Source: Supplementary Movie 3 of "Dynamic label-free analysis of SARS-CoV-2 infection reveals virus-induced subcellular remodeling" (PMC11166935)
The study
The authors combine label-free holotomographic microscopy, which maps refractive index, with machine-learning segmentation to follow organelles in living human U2OS cells expressing ACE2. They compare uninfected cells, cells infected with SARS-CoV-2 (Wuhan or Omicron BA.1), and cells made to fuse by the fusogenic protein Syncytin-1.

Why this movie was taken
It is one of seven control movies of uninfected U2OS-ACE2 cells (the printed "M" probably means mock). No dye is used. Right panel: refractive index signal in grey, a 2D maximum projection (-2 to +6 µm around focus); brighter means higher refractive index, which relates to biomolecule content. Left panel: the same field with computed masks: nuclei cyan, nucleoli magenta, mitochondria red, lipid droplets green; the thin white outlines are presumably the cell masks. Colours are software predictions, not fluorescence. The paper states one image every 12 min; the printed clock runs from 00h00min to 47h48min. Scale bar 20 µm.

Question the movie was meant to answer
How do the cells and their nuclei, nucleoli, mitochondria and lipid droplets look and behave over two days without virus?

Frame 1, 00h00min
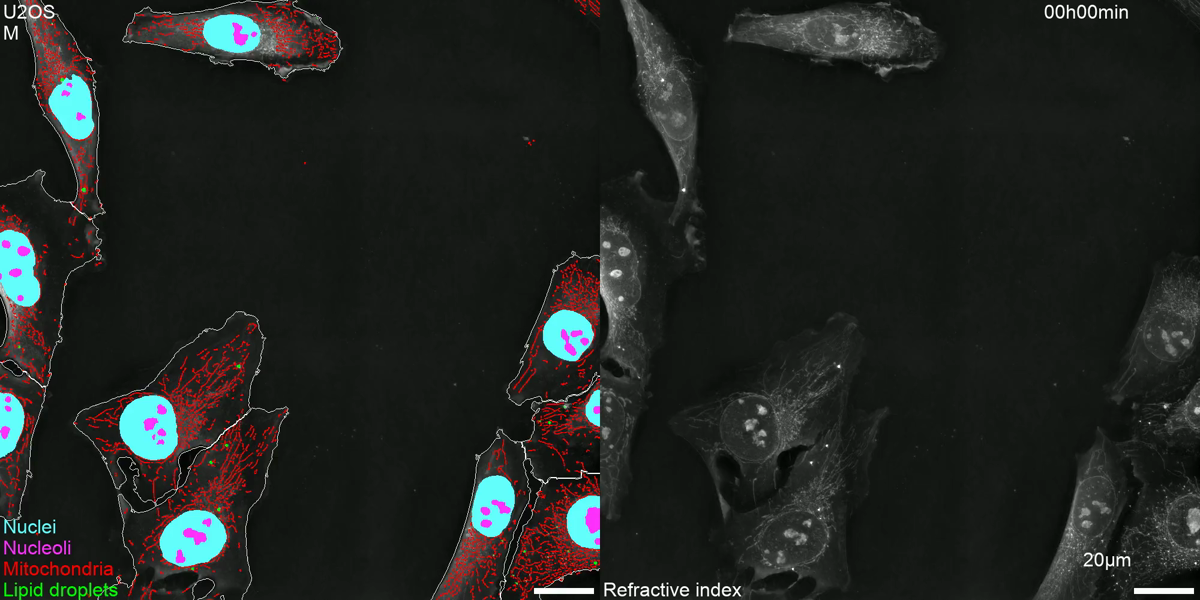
These are human osteosarcoma cells carrying the SARS-CoV-2 receptor ACE2 but given no virus, so they show what adherent, growing cells do to their organelles unprovoked. No dye is used: contrast comes from refractive index, so protein- and RNA-rich nucleoli and, above all, lipid droplets stand out from more dilute cytoplasm. Nucleoli make ribosomes, mitochondria supply ATP and normally move along microtubules while fusing and dividing, and droplets store neutral lipid. Two days should cover at least one division for many U2OS cells, which typically double in roughly a day, and will show how far these organelles vary without infection or induced fusion.

At the start the cells are in interphase, spread or elongated, and sparse, with much open substrate to migrate into. Each fully visible cell has one smooth, oval nucleus holding several compact nucleoli, as expected of active ribosome production; none is rounded for mitosis or visibly syncytial. In the paired cells of the close-up, mitochondria crowd beside the nucleus and extend as long threads into the broad protrusion, probably along microtubules radiating from a centrosome there. Droplets are few and small, suggesting little stored lipid. The neighbours touch along narrow borders but keep separate outlines, although the masks are predictions and may break up thin mitochondria.

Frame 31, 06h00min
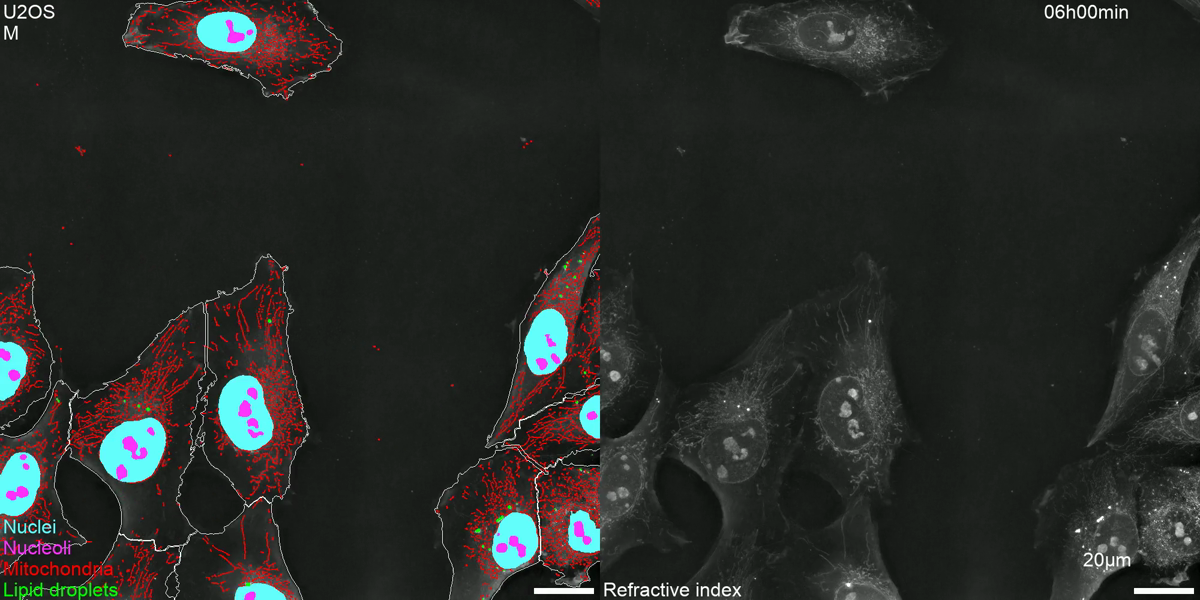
The cells are migrating and repeatedly remodelling their contacts without visibly fusing, and one divides. In the close-up pair, the leading cell spreads a broad lamella, then swings its protrusion around its neighbour, which moves up beside it; their nuclei stay separate. The leader's nucleus ends about 30 µm from its start. Its mitochondrial threads turn with the changing front, probably because microtubules and the centrosome reorient as actin pushes out new edges. Its nucleus bends and lengthens during the turns but keeps several nucleoli, suggesting mechanical deformation without nucleolar breakdown. The isolated cell at the top hardly travels, so motility varies even without virus.

Near the opposite border, a flat cell draws in and becomes dense by 04h24. At 04h36 it is furrowed, with a bright bar, probably segregated chromosomes, in the visible half and its sister cut off by the border. The visible daughter is already flattening at 04h48 and has a small nucleus by 05h12. A neighbour holds several lipid droplets, showing that uninfected cells also vary in lipid storage.

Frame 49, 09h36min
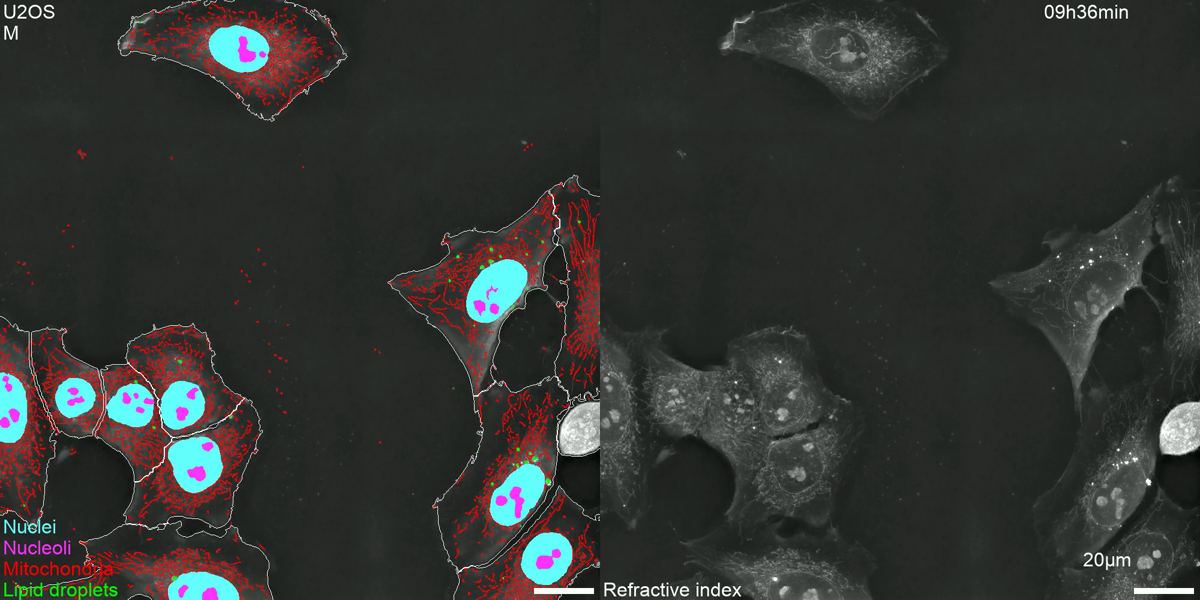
Two neighbours in the close-up divide in succession, so the crowded nuclei arise by division, not fusion. The first cell withdraws its base by 07h12, its nucleolar material irregular, probably in prophase. It is round at 07h24, shows two parallel high-index bands at 07h36, probably separating chromosomes, and is two dense daughters by 07h48. By 08h24 both have flattened, with small nuclei and nucleoli. Its neighbour, still spread at 08h36, draws in with a high-index bar by 08h48 and is two joined cells by 09h12; one flattens first, and both have nuclei by 09h36.

Rounding probably reflects adhesion loss and cortical tension, and concentrates the cell's contents into a thick, high-index body. In other cells CDK1 with cyclin A2 supports adhesion in interphase (PMC6122981), so adhesion loss presumably needs that support withdrawn. Mitotic CDK1 silences rRNA synthesis and dissolves nucleoli; the nucleus predicted inside the round cell at 09h00 is doubtful. Newborn mitochondria look shorter than the parents' threads, consistent with mitotic fission. Specks left where the first cell withdrew are probably membrane remnants, mislabelled as mitochondria. A cell at the opposite border also rounds, with a plate-like bar by 09h24, so it too is in mitosis.

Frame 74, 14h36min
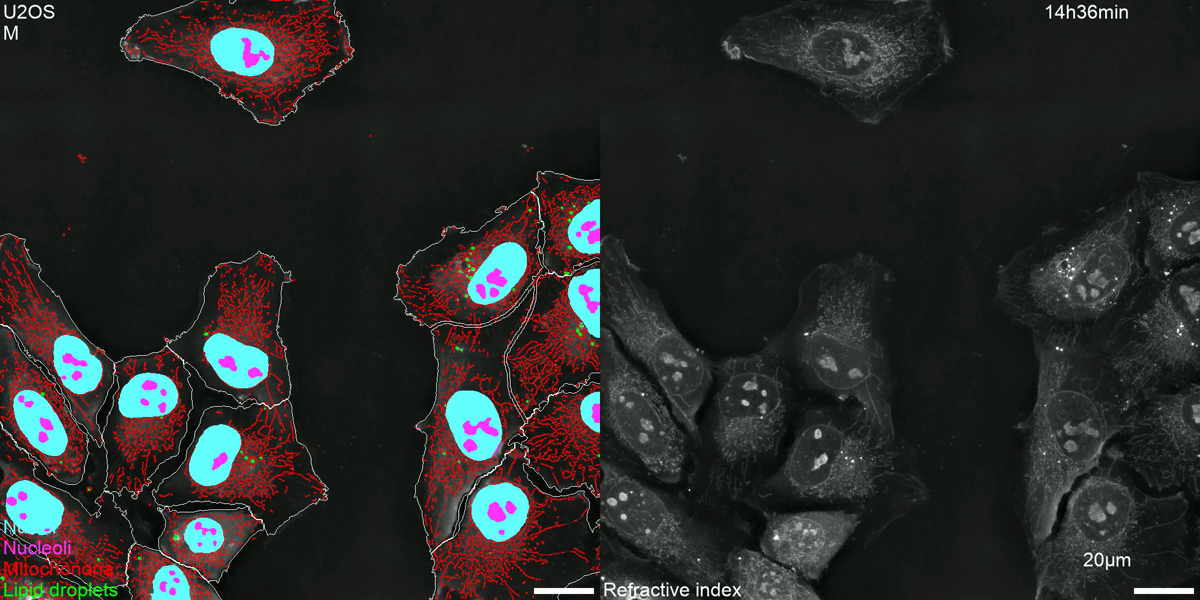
The daughters born around 08h–09h36 are now in interphase growth, and they polarise and separate. The later-born pair's nuclei lengthen from about 14 to 20 µm, consistent with G1 nuclear import and chromatin decondensation. Of the earlier-born pair, one nucleus enlarges by nearly half while the other, already larger, barely changes in area. Their nucleoli form one or two larger bodies, probably by coalescence around reactivated rDNA. One of these sisters pushes out a narrow ruffling protrusion by 13h00 that broadens by 13h48. Its mitochondria fill the space between the rear-lying nucleus and this front, presumably along microtubules from a centrosome there.

Division continues: a cell below them is spread at 13h36, dense and drawn in at 13h48, two joined daughters with bright bars, probably chromosomes, by 14h00, and two small cells with several small nucleoli by 14h36. The rounded border cell blebs at 09h48, as cells often do during cytokinesis, and one flattened daughter has nucleoli by 10h12; its sister is not clearly identifiable.

The droplet-rich cell retracts its tail by 11h12, and the neighbour below advances into the vacated space. Contacts tighten without fusion. The isolated top cell neither divides nor travels, so cycling is asynchronous.

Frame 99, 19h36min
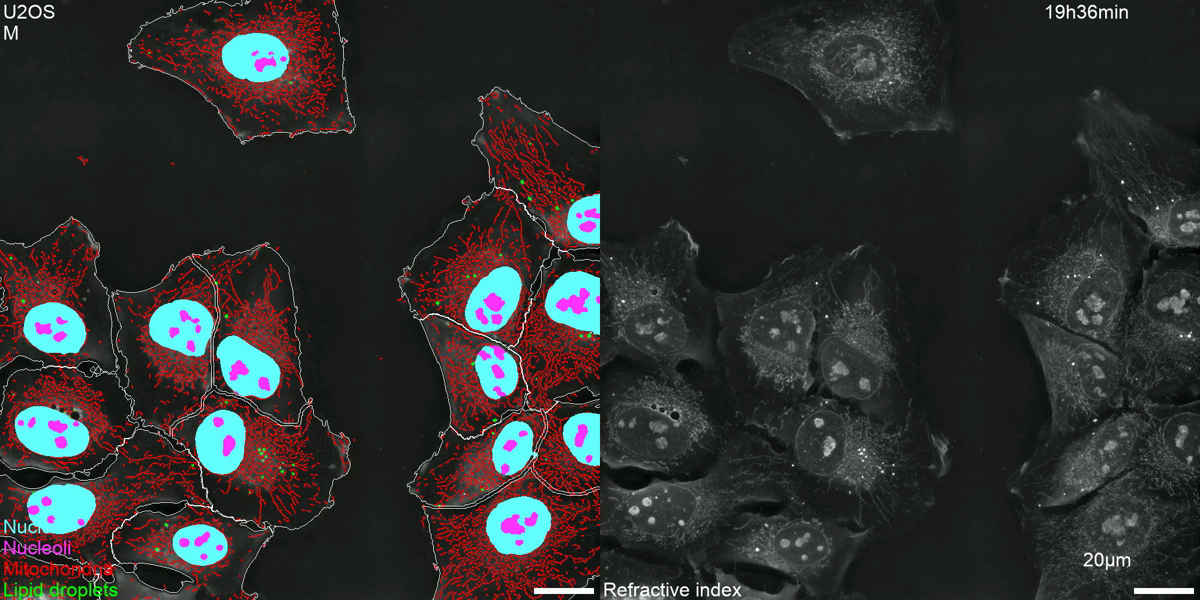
Proliferation continues: the elongated cell bordering open substrate divides. It is still spread at 17h24, with broken-up nucleolar material at 17h12 suggesting prophase. At 17h36 it is dense with a band across its middle, probably the metaphase plate; at 17h48 two bands have moved apart, consistent with anaphase; by 18h00 two daughters are joined by a thin bridge, presumably containing a midbody. Metaphase to two cells thus takes about 24 min. Small nuclei with nucleoli are recognised in both from 18h12, while the cells are still dense, and both have flattened by 18h48.

The remaining visible daughter from 14h36 spreads, its nucleus lengthening from about 13 to 18 µm as it grows. Among the older daughters, the central cell pushes a ruffling lamella between its neighbours. Its nucleus moves toward this front while most mitochondria stay behind, so mitochondria need not lead migration.

Round, low-index vacuoles appear beside some nuclei, probably fluid-filled macropinosomes. A larger dark opening, about 10 µm wide at 16h12 at the contact between three cells, is more likely a gap opened as one cell's edge retracts; it closes by 16h36. The droplet-rich cell shows fewer droplets, through lipolysis or dispersal. Neighbours stay unfused, and the isolated cell remains undivided.

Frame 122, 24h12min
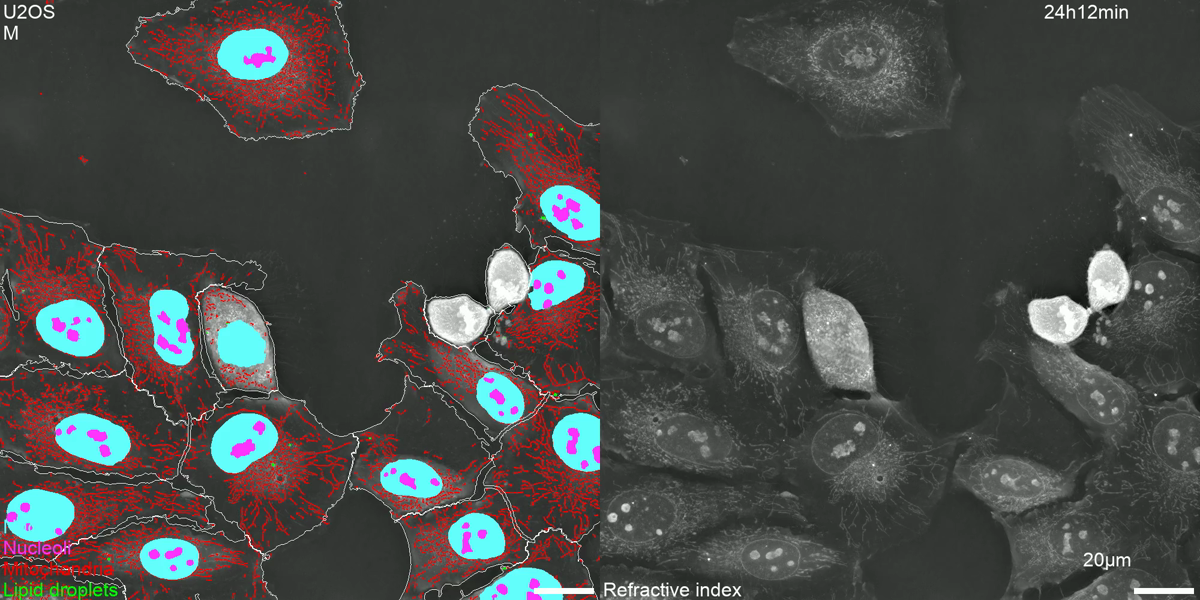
Mitosis continues as the colony closes its open gap. In the lower part of the field, the cell beside the 18h sisters is dense at 20h00 with a plate-like band, two daughters joined at a narrow waist by 20h12, and flat without predicted nuclei at 20h24; both have small nuclei and nucleoli by 20h36. A border neighbour's nucleoli fade among thread-like chromatin at 20h00, as in prophase; it pulls back from its contacts by 20h12–20h24 and a small nucleus with new nucleoli is present by 20h48, its sister unidentified. The large cell above has irregular nucleoli at 23h24, is drawn in at 23h48, shows a probable metaphase plate at 24h00 and by 24h12 is two dense daughters joined at a narrow waist. Across the gap, another cell has become dense without predicted nucleoli, probably in early mitosis.

Meanwhile a small-nucleus cell, probably one born around 18h, thrusts a broad, mitochondria-poor lamella across open substrate. It touches the opposite group at 23h24 and by 24h12 shares a border, still unfused. The perinuclear vacuoles disappear, probably by shrinking or maturing, and few droplets remain in the once droplet-rich cell. The isolated cell remains undivided after a day.

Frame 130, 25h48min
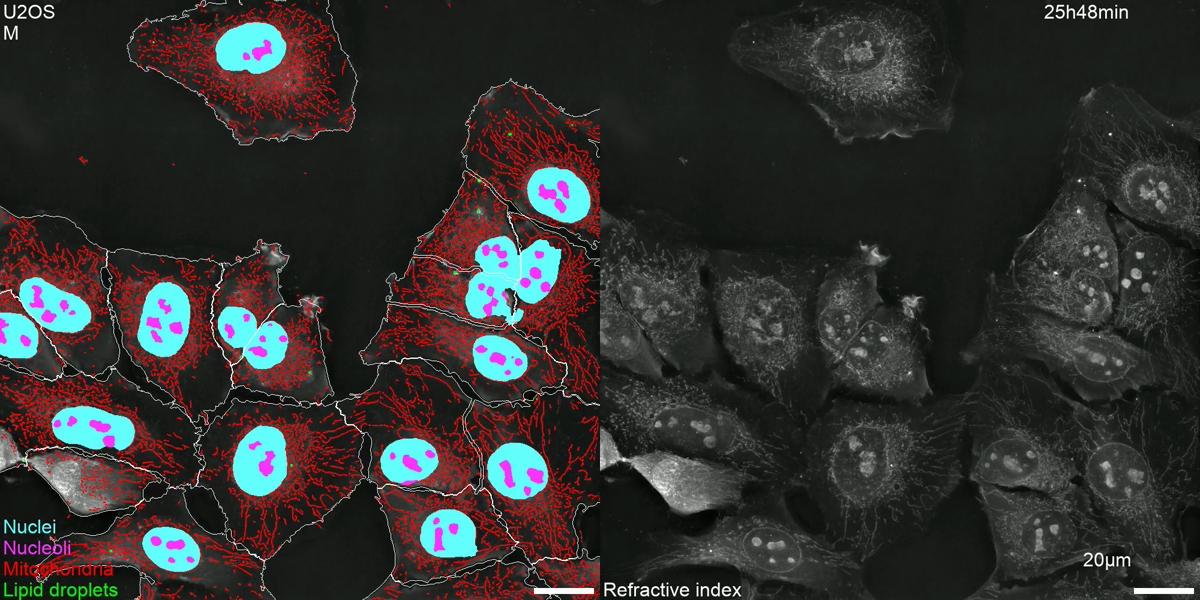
A burst of mitotic exits turns three mitoses into new cells, adding to the crowding without fusion. The dense pair seen in cytokinesis has flattened by 24h48, each daughter with a small nucleus and several nucleoli, so readhesion and the return of visible nucleoli take only about 36 min. The dense cell across the gap shows a single band at 24h24, probably its metaphase plate, and two separated bands at 24h36, as in anaphase. By 24h48 one daughter lies flat while its sister is still round and dense, and by 25h00 both have predicted nuclei and nucleoli. The nucleus predicted inside that dividing cell was therefore probably chromosomes or misread cytoplasm.

These newborns spread toward open substrate and raise high-index ruffles at their free edges, probably actin-driven. In the other group, both sisters' nuclei press against a neighbour's, resembling a syncytium, but cell borders still separate them.

Near the lower border, a cell with a nucleus at 25h12 is drawn in by 25h24, becomes a dense, furrowed body by 25h36 and two cells joined by a narrow neck at 25h48. The isolated cell remains undivided.

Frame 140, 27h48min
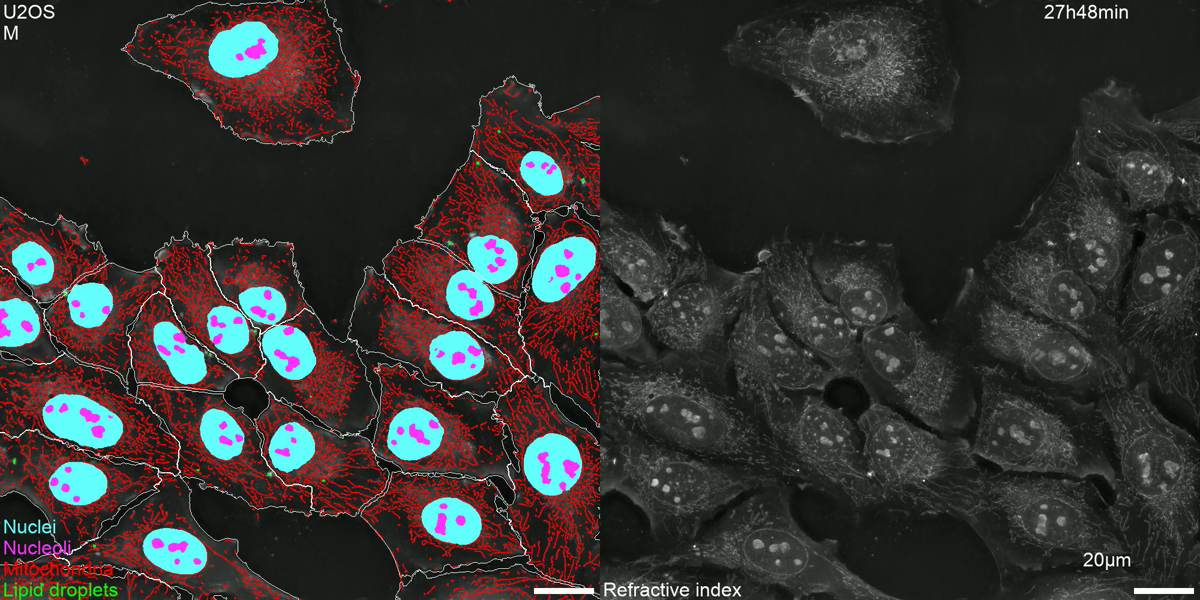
Division now peaks: four spread cells round up, divide and respread, while the sister that stayed in view of the pair last seen in cytokinesis rebuilds its nucleus by 26h12. The central cell is round with a plate-like band at 26h12 and two daughters by 26h36. The larger cell below and a cell at the border, both still spread at 26h24, are dense at 26h48 and paired by 27h12; near the opposite border, another finishes with a narrow waist by 26h48. The larger cell's chromosomes probably lie in a single band at 26h48 and two at 27h00. The irregular "nuclei" and "nucleoli" predicted inside the round cells are probably chromosomes.

Newborns flatten before nuclei are recognised, with short mitochondria that look longer by 27h48.

Rounding also opens the sheet: a hole appears at 26h36, as the central cell divides and contracts away from its neighbours. It narrows while the larger cell rounds beneath it, widens to about 20 µm at 27h24 and is 14 µm at 27h48 as daughters spread around it. Its smooth rim suggests tension, perhaps from actomyosin.

One newborn's nucleus presses against those of the 25h sisters, and some sister borders are briefly unpredicted, but outlines later separate them. The isolated cell remains undivided.

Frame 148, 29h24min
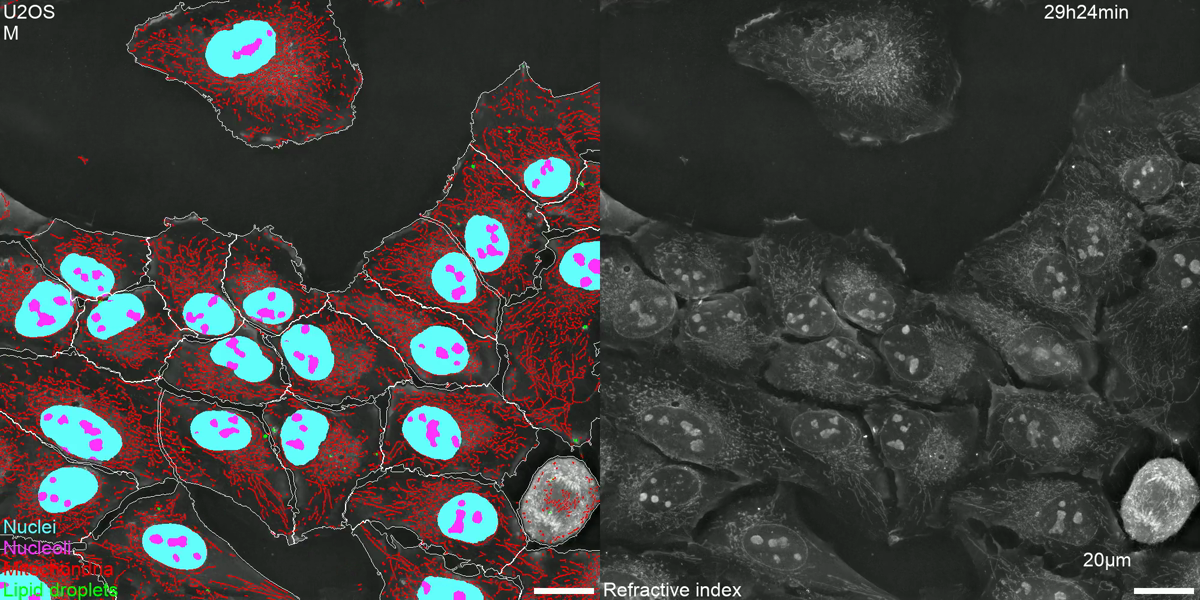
The sheet seals its gaps by migration while another border cell passes through mitosis. The hole left by the earlier divisions loses its smooth rim, becomes angular by 28h24 and shrinks to a narrow seam by 28h48–29h12. A neighbouring cell slides past its companion into this area, so crawling and lateral spreading probably do more than the contractile rim suggested earlier. The two cells' predicted nuclei merge at 28h36–28h48 but are separate by 29h24, so their nuclei probably overlapped in projection rather than fused. Cells facing the notch in the open front also extend toward each other and now share borders, unfused.

The large border cell is still spread at 28h48, its chromatin granular as in prophase. By 29h00 it has drawn in and its nucleoli are fading; at 29h12 a high-index band crosses its middle, probably the metaphase plate, and the nucleus predicted there is a misreading. By 29h24 it is a dense body about 25–30 µm across with two curved bands facing each other across a dimmer centre, most likely separating chromosomes with the spindle midzone between them. A neighbour with long mitochondria occupies the ground beside it. The isolated cell remains undivided.

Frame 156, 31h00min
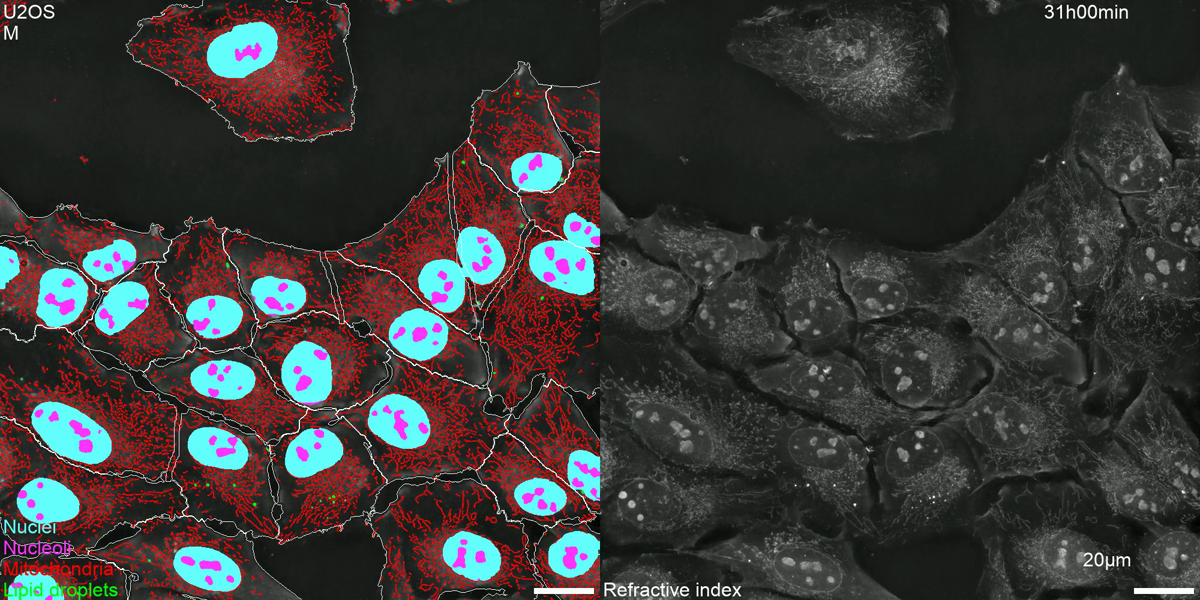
The dense border cell completes division, then its daughters rebuild interphase organelles. By 29h36 its separating halves are two bright, angular cells joined only by a narrow bridge with a bright dot, probably the midbody, and already gripping the substrate. One daughter has a small nucleus with nucleolar material by 30h00, and its sister's enters view by 30h12. By 31h00 the first nucleus has lengthened from about 13 to 17 µm, with several nucleoli, and mitochondria in both form longer threads.

The colony also fills the notch in its open front, which advances about 13 µm. A cell behind it squeezes between neighbours to the free edge, its nucleus following; the smooth, concave margin suggests actomyosin tension alongside crawling. Two neighbours in the lower sheet show more droplets, perhaps from modest lipid storage or droplets moving into focus. Borders persist, and the isolated cell remains undivided.

